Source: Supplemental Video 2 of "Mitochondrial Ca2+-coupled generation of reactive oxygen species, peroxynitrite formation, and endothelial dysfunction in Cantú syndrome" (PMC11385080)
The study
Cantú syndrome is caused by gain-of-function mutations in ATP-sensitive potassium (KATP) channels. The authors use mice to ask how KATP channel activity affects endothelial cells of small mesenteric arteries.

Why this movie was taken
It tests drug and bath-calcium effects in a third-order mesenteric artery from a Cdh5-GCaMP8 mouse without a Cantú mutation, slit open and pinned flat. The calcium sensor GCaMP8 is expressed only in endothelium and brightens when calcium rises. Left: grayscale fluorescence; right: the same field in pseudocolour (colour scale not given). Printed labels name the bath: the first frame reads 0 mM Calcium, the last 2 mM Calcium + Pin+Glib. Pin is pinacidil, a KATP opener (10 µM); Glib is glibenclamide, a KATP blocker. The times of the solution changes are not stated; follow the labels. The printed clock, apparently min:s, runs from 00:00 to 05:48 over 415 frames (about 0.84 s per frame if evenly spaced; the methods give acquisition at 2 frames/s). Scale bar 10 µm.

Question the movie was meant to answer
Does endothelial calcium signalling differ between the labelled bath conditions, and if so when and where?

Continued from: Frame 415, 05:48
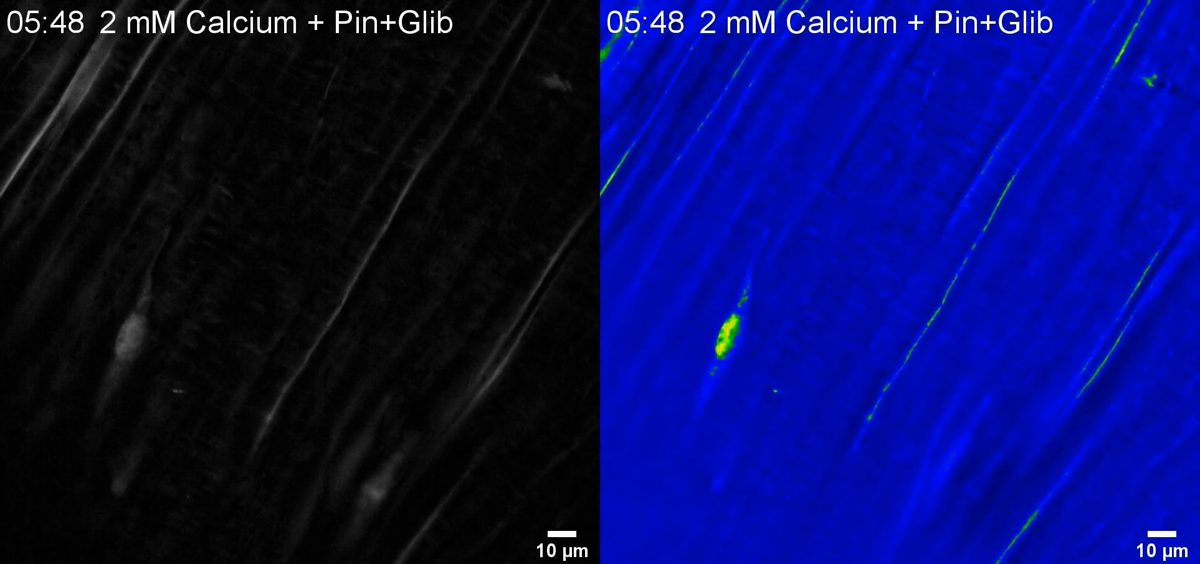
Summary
Endothelial calcium reflects release from the endoplasmic reticulum, entry through membrane channels and removal by pumps. Open KATP channels should hyperpolarize the cells and strengthen the pull on entering calcium, but only if there is calcium outside and an entry route is open.

Without bath calcium, no cell flashed and no wave crossed, either before pinacidil (00:00–00:49) or with it (00:49–02:29). One patch began to brighten very faintly from about 01:43. After calcium returned at about 02:30 that patch sped up and became a large spindle by 03:20. By 03:22 a small site, a tapered cell, a long band and an adjoining pair were also active. Next to the small site, another cell fired briefly at 03:26–03:30 and again at 03:52. The small site and tapered cell had faded by 04:00 and the spindle was falling, all before glibenclamide could be blamed.

With glibenclamide on the label, the spindle held a reduced plateau. One pair member, already falling from 04:02, lost about half its signal by 04:50; the other fell more slowly to about half by 05:46. The firing cell continued near 04:15, 04:38, 04:49, 05:19 and 05:47. No wave crossed the sheet.

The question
Partly. Endothelial signalling clearly differs with bath calcium: no flash occurs through 02:29, then individual cells become strongly active, clearly by 03:01–03:22. Pinacidil caused no clear signalling without bath calcium, apart from the faint patch, which could be a slow calcium rise or focus. Glibenclamide did not abolish signalling. It did not start the repeated firing either: that cell fired twice in pinacidil, and its first four peaks were 23–24 s apart across the switch. Sustained signals shrank under glibenclamide, as loss of a KATP pull on calcium could do, but the spindle and one pair member were already declining.

The movie cannot isolate KATP's effect. It has no calcium-alone period or voltage measurement, drug order is fixed, the wall moves, and map resets (00:50, 02:30, 04:10) hide baseline differences. The raw image runs smoothly through those resets.

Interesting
1. One cell keeps its rhythm across the switch to glibenclamide, with first intervals of 24, 23 and 23 s. This could be cycles of IP3-receptor release and store refilling, little affected by KATP. I am confident that it fires repeatedly in both conditions, but only moderately confident of the mechanism. IP3-receptor block, SERCA block and TRPV4 block, each applied separately, would distinguish release from entry.

2. Active cells keep separate schedules, and silent neighbours are not recruited. In other intact resistance arteries, IP3-evoked signals can spread regeneratively from cell to cell (PMC12243451), so these events may be too weak to trigger neighbours, or coupling for calcium and IP3 may be poor here. I am fairly confident that no wave spreads in this field, but not of the cause. Uncaging IP3 in one cell, with gap junctions open or blocked, while imaging calcium and voltage would test this.

3. The adjoining pair switches on within about 3 s at 03:18–03:21, yet its members decline separately: one from about 04:02, the other from about 04:17. They may share a trigger but differ in entry channels or pumps, or may be damaged by pinning; wall movement may add to the falls. I am confident that they part, but the cause is open. Viability dye, calcium removal and glibenclamide given without a preceding decline would help.

